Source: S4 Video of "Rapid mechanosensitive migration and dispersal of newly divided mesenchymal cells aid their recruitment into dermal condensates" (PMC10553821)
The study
The authors film mesenchymal cells, the motile cells scattered in extracellular matrix beneath the epithelium, in cultured mouse and chicken embryonic skin. They track individual cells to describe how they move and divide.

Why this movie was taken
Most of the filming was done in mouse skin, and this movie looks at dividing mesenchymal cells in a second vertebrate. It shows an E6.5 skin explant from the Chameleon chicken line, in which cell-permeable TAT-Cre switches on cytoplasmic fluorescent proteins in a sparse set of cells. Green fills the whole labelled cell, not just the nucleus; unlabelled cells are dark. Dots in magenta, cyan and red were added by the authors to mark three tracked dividing cells and their daughters; a circle in the same colour marks the point of division. Single-panel confocal time-lapse, one frame every 15 min, with the printed clock running from 00:00:00 to 05:15:00 (h:min:s). Scale bar 100 µm. No drug or stretch is mentioned for this movie.

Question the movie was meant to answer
How do mesenchymal cells in chicken skin behave around the time they divide, in shape, position and movement, compared with their labelled neighbours?

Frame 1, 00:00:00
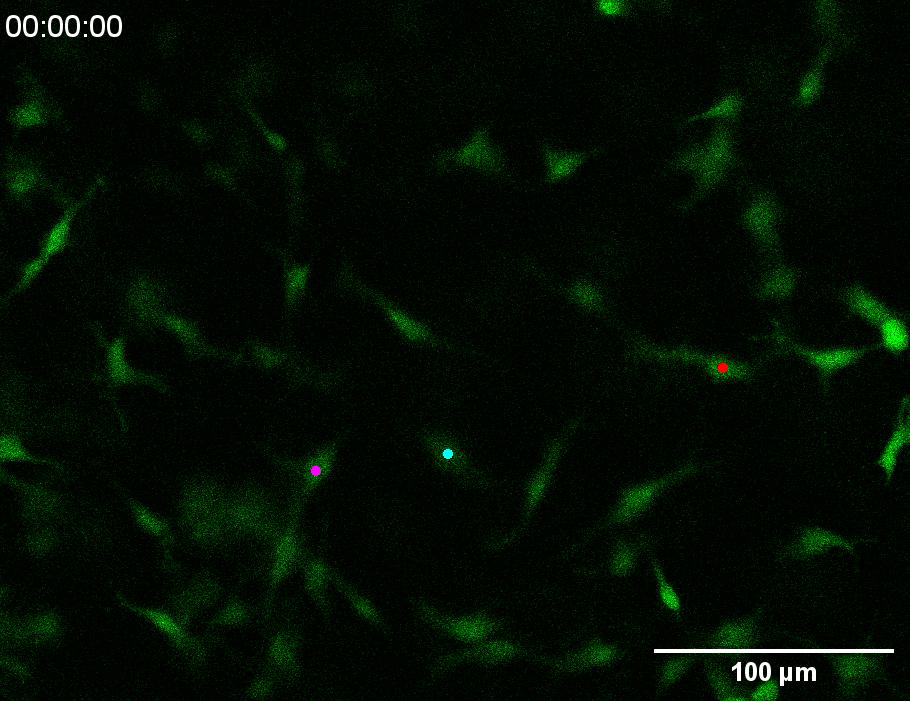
Embryonic chick dermis at E6.5 is a loose mesenchyme, with fibroblast-like cells suspended in hydrated extracellular matrix beneath the epithelium. Such cells normally move by pushing out actin-driven protrusions, gripping matrix or neighbours, and pulling the cell body along with actomyosin. TAT-Cre has switched on cytoplasmic fluorescent protein in only some of them, so each labelled cell shows its body and processes, while the dark spaces hold unlabelled cells as well as matrix. Brightness probably reflects expression level and depth more than cell state.

Division competes with this migratory machinery: in many cell types, mitotic entry withdraws protrusions and rounds the cortex before an actomyosin ring splits it. The experiment asks how far that happens in tissue, and whether cells and their daughters move differently from neighbours around division.

For now the labelled population looks mostly interphase and migratory in form, with spindle-shaped or branched cells pointing in varied directions and no obvious shared alignment. The red-tracked cell extends a process roughly 40 µm from its body, on the side away from a three-pronged neighbour; whether that process leads or trails cannot be told yet. The other two tracked cells are also unrounded, one tapering and one faint, probably partly out of focus. None shows a cleavage furrow, and a single frame cannot reveal movement.

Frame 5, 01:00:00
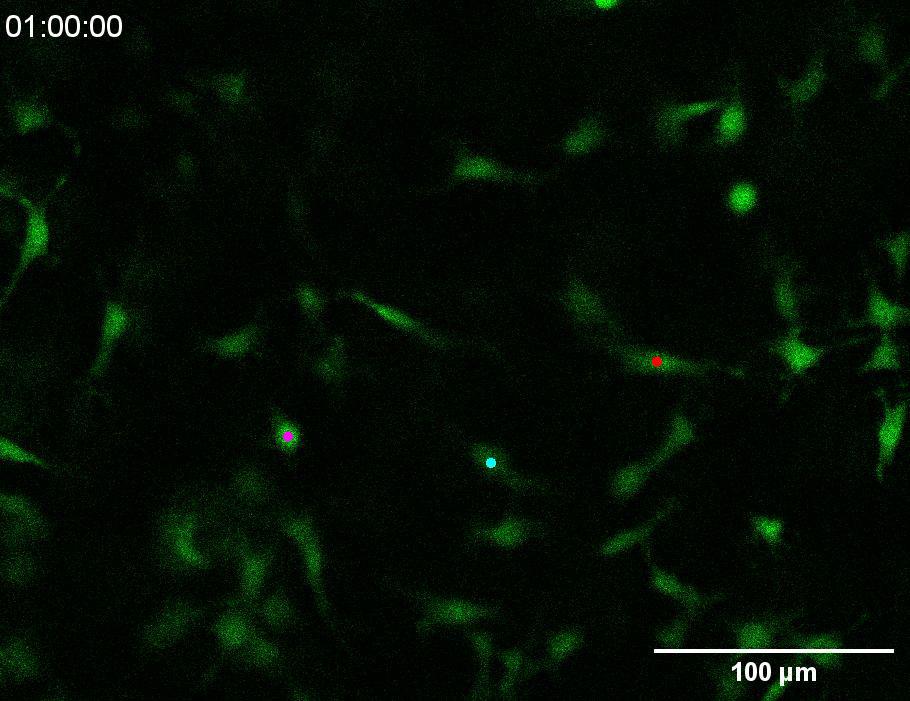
Mesenchymal cells here give up their migratory shape to divide and regain it within minutes. An unmarked cell below the red-tracked one loses its long process over 30 min and by 00:45 is two compact, bright spheres about 16 µm apart. By 01:00 those daughters have elongated along the division axis to about 30 µm apart, still linked by a thin strand, either a midbody bridge or trailing processes. Probably cortical tension and loosened adhesion drive the rounding, and renewed protrusion the quick separation. A second unmarked pair near the lower edge does the same.

At upper right another cell is a smooth, bright sphere, as expected in mitosis, with no furrow yet. Cytoplasm gathered into a sphere would explain the brightening. The magenta-tracked cell has also drawn in its process and become more compact and brighter, but it is still angular, so this could be either early mitotic entry or a contraction during migration.

The red- and cyan-tracked cells still migrate, by roughly 28 and 18 µm. The red one advances along its long process, which is therefore a leading process.

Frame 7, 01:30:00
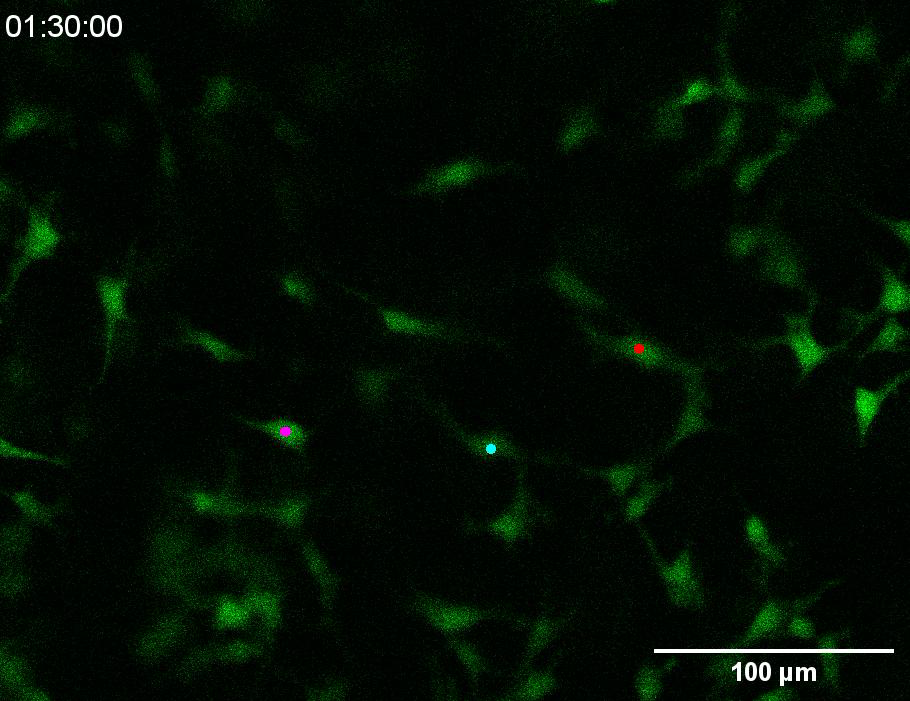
Three more unmarked cells complete division, and all lose their round shape within about 15 min. The upper-right sphere noted at 01:00 has become two bodies about 18 µm apart by 01:15, and by 01:30 these are roughly 30 µm apart, the brighter one already elongated with a process. Just above, a compact cell splits into two blobs about 14 µm apart, which then lengthen away from each other. Toward the lower right, a third cell is a bright sphere at 01:15 and two separated bodies about 17 µm apart at 01:30, one already slender. Such quick respreading suggests that daughters rebuild protrusions and adhesions almost as soon as the furrow closes, probably helping to move them apart.

The earlier daughters below the red-tracked cell are now about 40 µm apart, and one has a curved process reaching toward that cell, possibly touching it.

The magenta-tracked cell has put out a process again without dividing, so its earlier compaction was probably a migratory contraction rather than mitotic entry. The red-tracked cell keeps travelling in the direction of its leading process, by about 9 µm, and the cyan-tracked cell shifts about 6 µm while extending long processes; neither has rounded.

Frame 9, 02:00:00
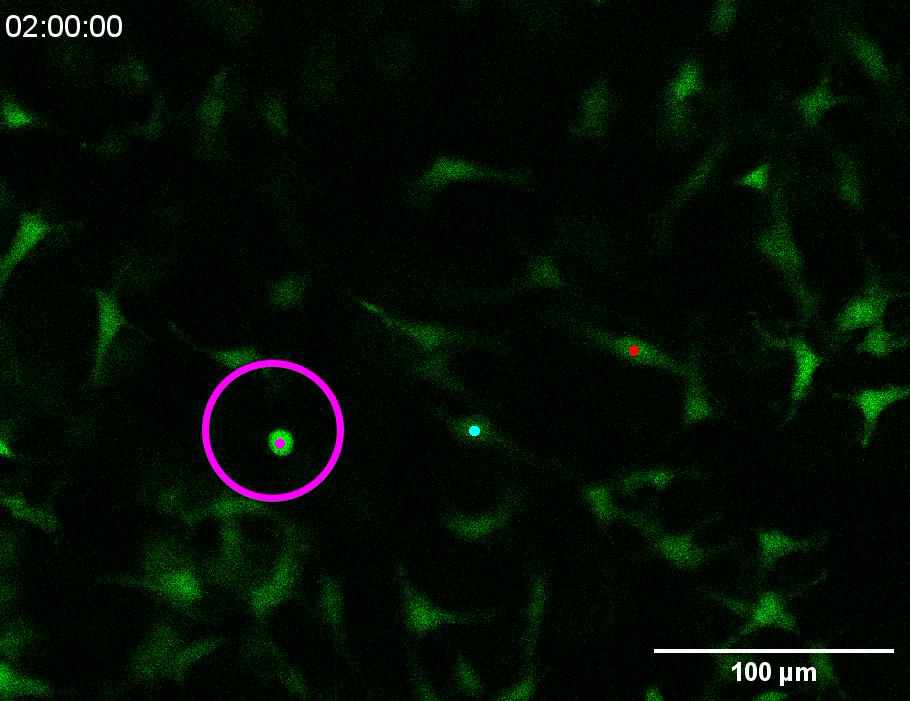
The magenta-tracked cell now enters mitosis, giving up its migratory shape completely. It still tapers at 01:45, though its leftover process has shortened from roughly 20 µm to 12 µm. By 02:00 it is a smooth, bright sphere about 10-11 µm across with no visible process. The final rounding therefore takes under 15 min. Probably Cdk1-driven loosening of matrix adhesions, RhoA-myosin cortical tension and rising internal pressure produce it, as in other rounding cells, giving the spindle room to form. No furrow is visible, so the circle marks where division happens rather than a completed split; the cytoplasmic label cannot show chromosomes.

Its displacement is small, about 5 µm over 30 min, whereas the unrounded neighbour just above advances about 11 µm toward it and the cyan-tracked cell moves about 10 µm. Losing grip on the matrix would explain the difference, but one cell over one interval is weak evidence. The red-tracked cell barely shifts, and remains close to the unmarked daughter's process.

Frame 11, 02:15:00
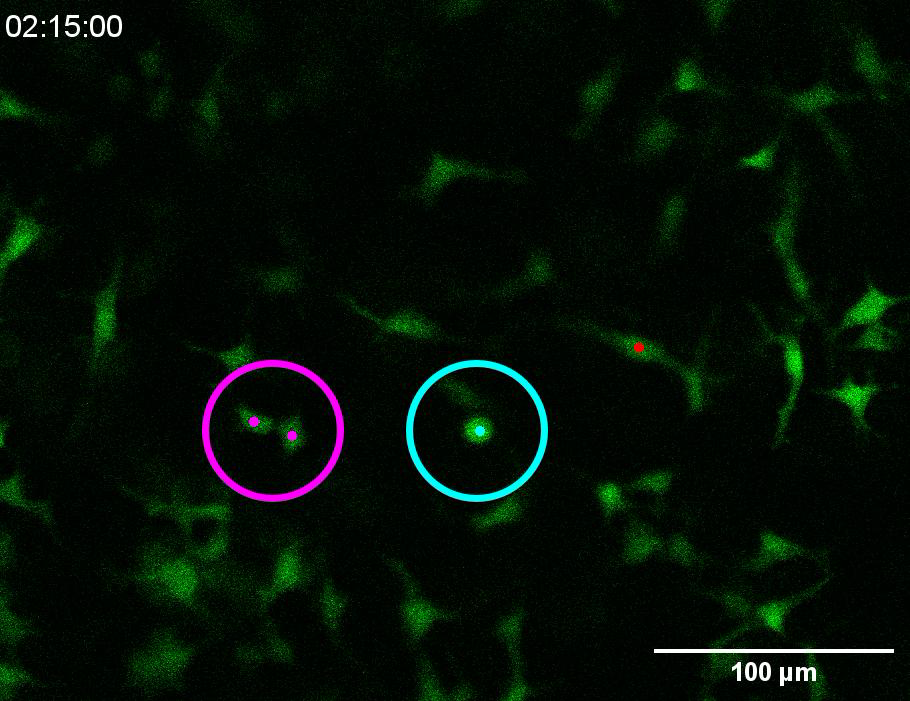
The magenta-tracked cell completes its visible split while the cyan-tracked cell rounds up. The sphere at 02:00 is now two dimmer daughters about 17 µm apart. Since the mother still tapered at 01:45, rounding and cleavage together took under 30 min. Both daughters are already irregular, one pointed away from its sister, so they are probably regaining protrusions as the actomyosin furrow finishes; spindle elongation may also help push them apart. The cytoplasmic label cannot show whether a thin bridge remains.

The cyan-tracked cell withdraws processes spanning roughly 60 µm and becomes a bright, unfurrowed sphere about 11 µm across, shifting only 2 µm. A faint body beside it is probably a neighbour, though a remnant process is possible.

The neighbour above the magenta pair now barely moves, while the daughters' midpoint lies about 7 µm from the mother's position, weakening my 02:00 movement comparison. The red-tracked cell stays spread and nearly still.

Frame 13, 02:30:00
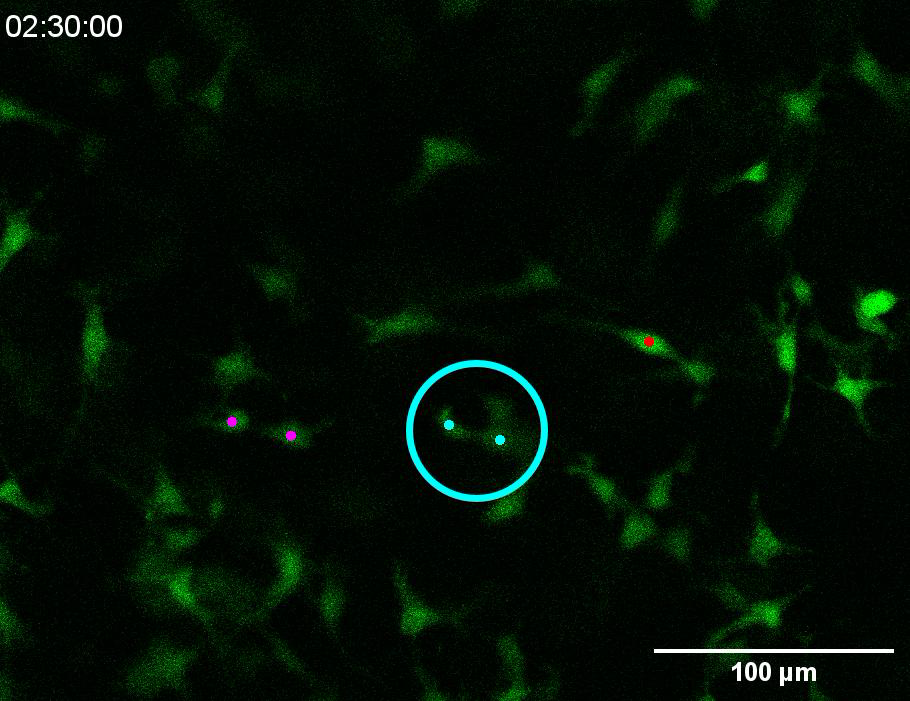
The cyan-tracked cell has divided, following nearly the same schedule as the magenta one: it was spread at 02:00, a sphere at 02:15, and is now two dimmer daughters about 22 µm apart. Their midpoint lies only about 2-3 µm from the mother's position, so the daughters separate around a nearly fixed site. The left daughter is already elongated, with a tail toward its sister, either early respreading or the remains of the intercellular bridge. The faint material above the right daughter could be its new process or the neighbour noted at 02:15.

The magenta daughters have moved from 17 to about 25 µm apart, each with a thin process pointing away from its sister. This fits renewed protrusion and traction taking over from cleavage. Almost all of the widening comes from the left daughter, which moves about 9 µm while its sister stays put, so sisters may regain motility unequally.

The red-tracked cell slips back about 5 µm, away from its long leading process, while its body narrows and brightens by nearly half. This may be the start of rounding, but the magenta cell's earlier compaction without division means shape alone cannot decide. At the far right edge an unmarked branched cell has gathered into a bright, compact oval, probably in mitosis.

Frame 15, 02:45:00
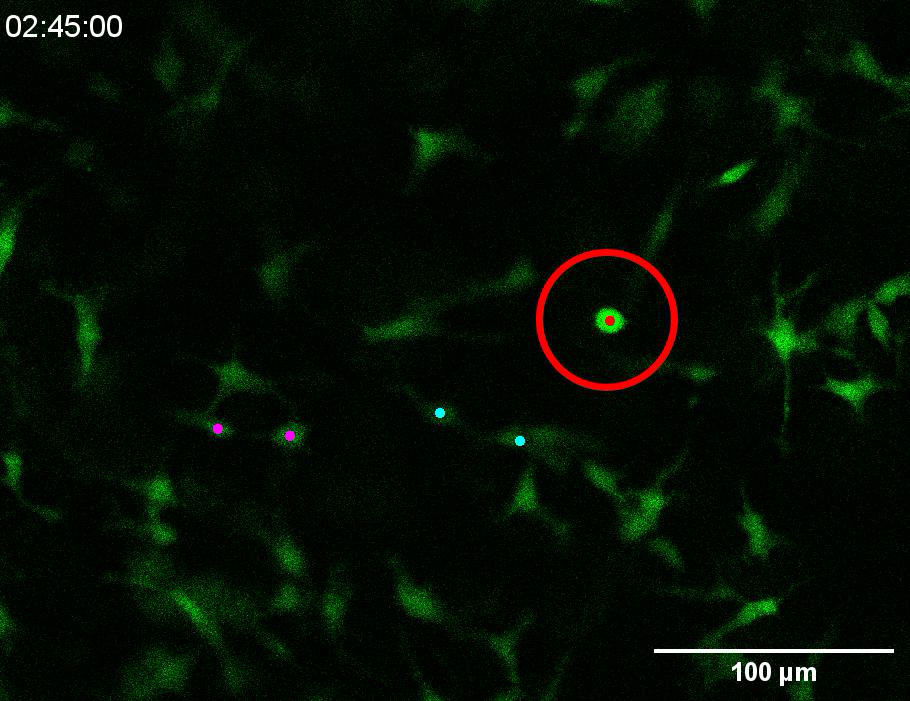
The red-tracked cell now enters mitosis, and it rounds up while being displaced. Within 15 min it goes from a spindle with a long leading process to a bright sphere about 11-12 µm across, with no furrow yet. Its centre lands about 18 µm away, along the path of that process, whereas the magenta and cyan mothers shifted only 2-5 µm over comparable intervals. Probably the rear let go first while the front still held, so contraction drew the cytoplasm forward; the narrowing and brightening at 02:30 was probably the beginning of this. The daughter cell behind it hardly moves, and any contact between them is gone. So rounding does not always hold a cell in place.

The cyan daughters widen from 22 to about 35 µm, both moving outward and tapering, which suggests restored traction. The right one overlaps a faint body, blurring its outline. The magenta daughters reach about 30 µm, again almost entirely through the left one, strengthening the case for unequal motility between sisters.

The compact cell at the right edge apparently divides too, replaced by two tapering cells that point away from a shared spot.

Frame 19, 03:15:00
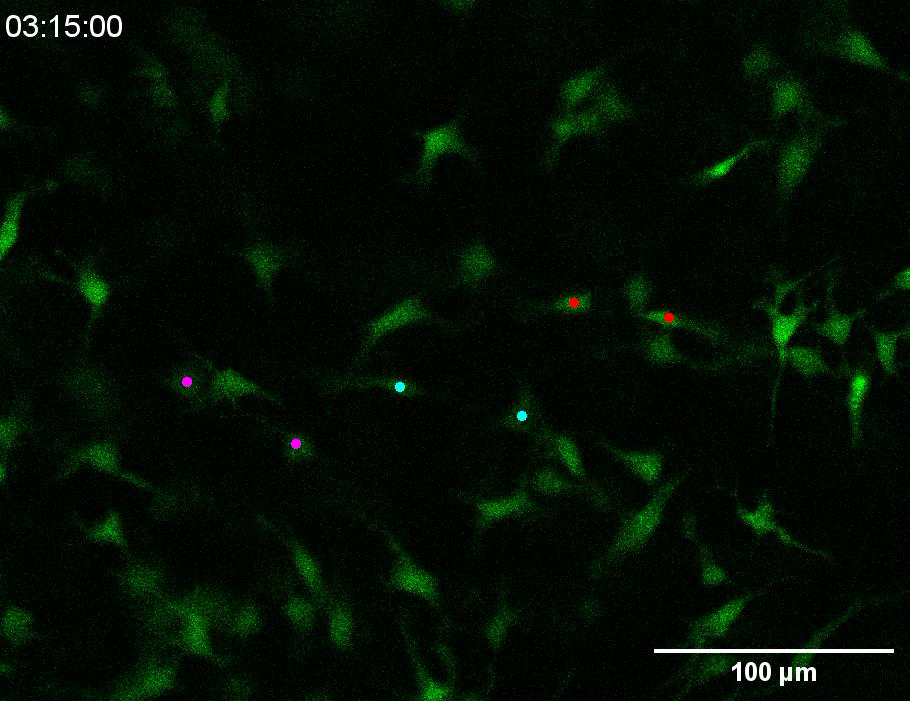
The red-tracked cell divides and its daughters rebuild migratory shapes as fast as the other two pairs did. The sphere becomes two irregular daughters about 26 µm apart by 03:00, joined by a thin strand that is either the intercellular bridge or trailing processes. Their midpoint is only about 3 µm from the mother's position, so the displacement seen during rounding did not continue through cleavage. By 03:15 they are about 40 µm apart with no strand visible. Each is elongated with a process pointing away from its sister, and the right one moves about 11 µm against 4 µm for the left, probably through new front traction.

The other sisters also part unequally. The magenta pair reaches about 52 µm, mostly through the left daughter, which turns and ends up beside a nearly stationary neighbour. The cyan pair pauses near 33-35 µm, then opens to about 52 µm, largely as the left daughter advances about 15 µm. Such stop-and-go travel, long after cleavage, fits active migration better than residual push from the division. The dim daughters may be partly out of focus.

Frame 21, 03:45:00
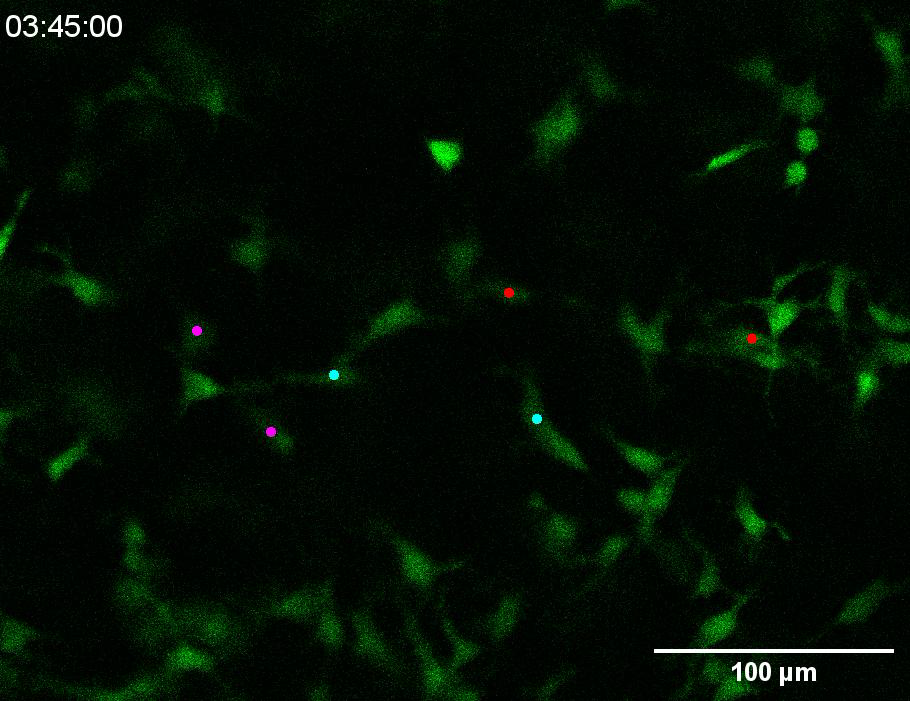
The red-tracked daughters have become fast, directed migrants: in the 45 min since they were first seen as two cells they have gone from about 26 to 103 µm apart, most of it in the last 30 min. From 03:15 to 03:45 each keeps travelling outward along the division axis, the left by about 28 µm and the right by about 36 µm, while several unmarked interphase neighbours shift under 10 µm. Sustained travel this long after cleavage needs renewed traction, probably with polarity inherited from the division axis. The right daughter now overlaps a branched neighbour, though contact is uncertain.

The cyan left daughter again pauses, then advances about 23 µm in 15 min along its leading process, toward a neighbour of the magenta pair. The magenta sisters stay about 52 µm apart but both turn off axis, so separation does not dictate later direction.

At upper right, an unmarked spindle-shaped cell rounds and splits within 15 min into two spheres about 14 µm apart. A branched cell at upper centre withdraws its processes and brightens, possibly entering mitosis, but is still angular.

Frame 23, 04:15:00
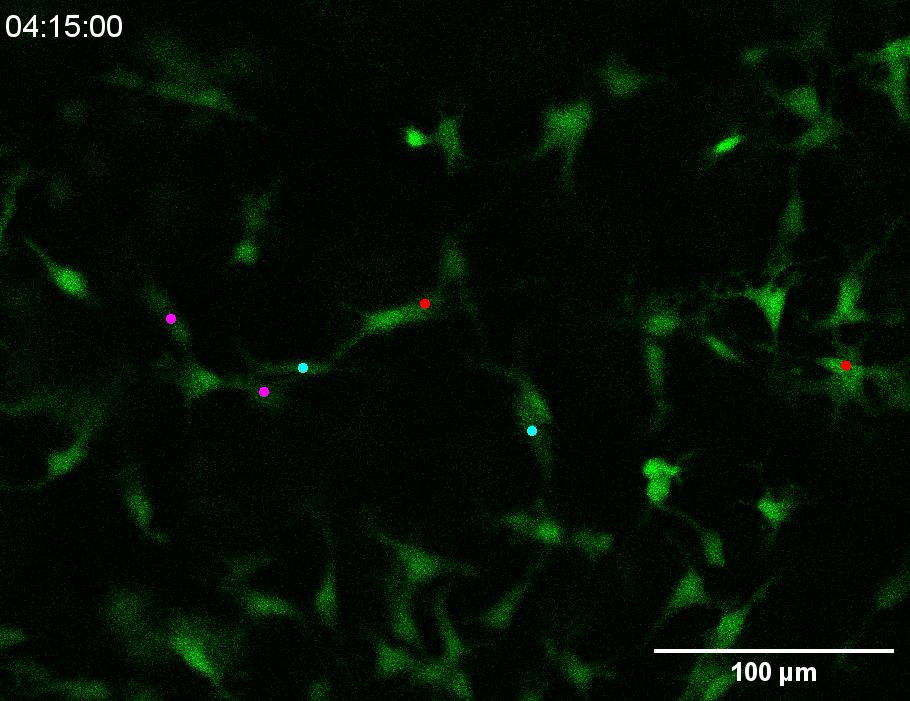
The branched cell at upper centre was entering mitosis, as suspected: by 04:00 it is two bright spheres about 9 µm apart. By 04:15 they are about 15 µm apart, and one sister has spread and sent out processes while the other stays compact. Daughters probably rebuild adhesions at different rates. The lower daughter of the upper-right pair is already a slender spindle. Lower right of centre, another branched cell draws in most of its processes and by 04:15 is a bright figure-of-eight, apparently in cytokinesis.

The red-tracked daughters keep travelling outward, the left about 35 µm and the right about 41 µm in 30 min, and are now roughly 177 µm apart. Two interphase neighbours on the left daughter's side move under about 7 µm, so persistent traction remains the best explanation. That daughter has reached the end of one of these elongated cells, where contact could eventually redirect it.

Other sisters differ. The cyan pair widens only from 87 to 99 µm, mostly through the left daughter. Both magenta daughters move 12-17 µm yet end about 49 µm apart, because the lower one follows in the direction of the upper. Motility persists after division, but outward separation does not always.

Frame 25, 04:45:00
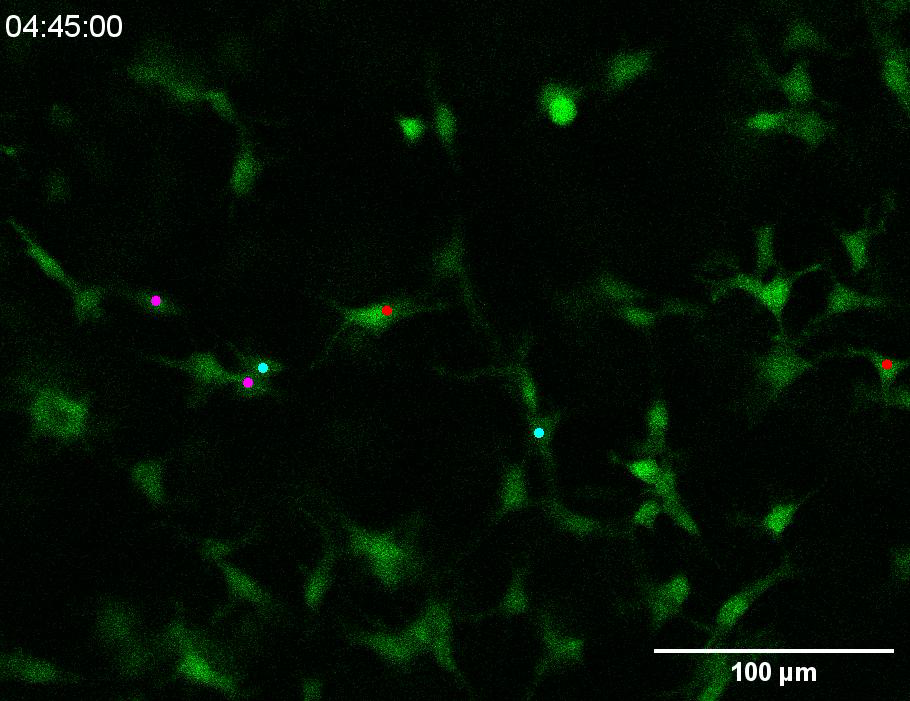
The tracked daughters are slowing and their paths no longer follow the division axis, so the post-division burst appears to be ending. The red sisters move about 15-17 µm by 04:30, then only 2-3 µm, leaving them about 209 µm apart. The left one now overlaps the body of the elongated neighbour it reached, so contact may have halted it, but the right one slows at the same time. The left cyan daughter also slows and ends about 9 µm from the lower magenta daughter, so cells from different divisions can converge.

At far left, an unmarked tapered cell becomes a sphere by 04:30 and two elongated daughters about 25 µm apart by 04:45. They separate roughly along its former long axis, suggesting that interphase shape may guide spindle orientation. The pair lower right of centre, already cleaving at 04:15, is still two rounded bodies about 11 µm apart at 04:30, and loses that form only by 04:45 among crowded neighbours, so respreading is not equally quick everywhere.

The upper-centre cell near the slow-spreading pair retracts its processes over 30 min into a bright, unfurrowed sphere, probably in mitosis.

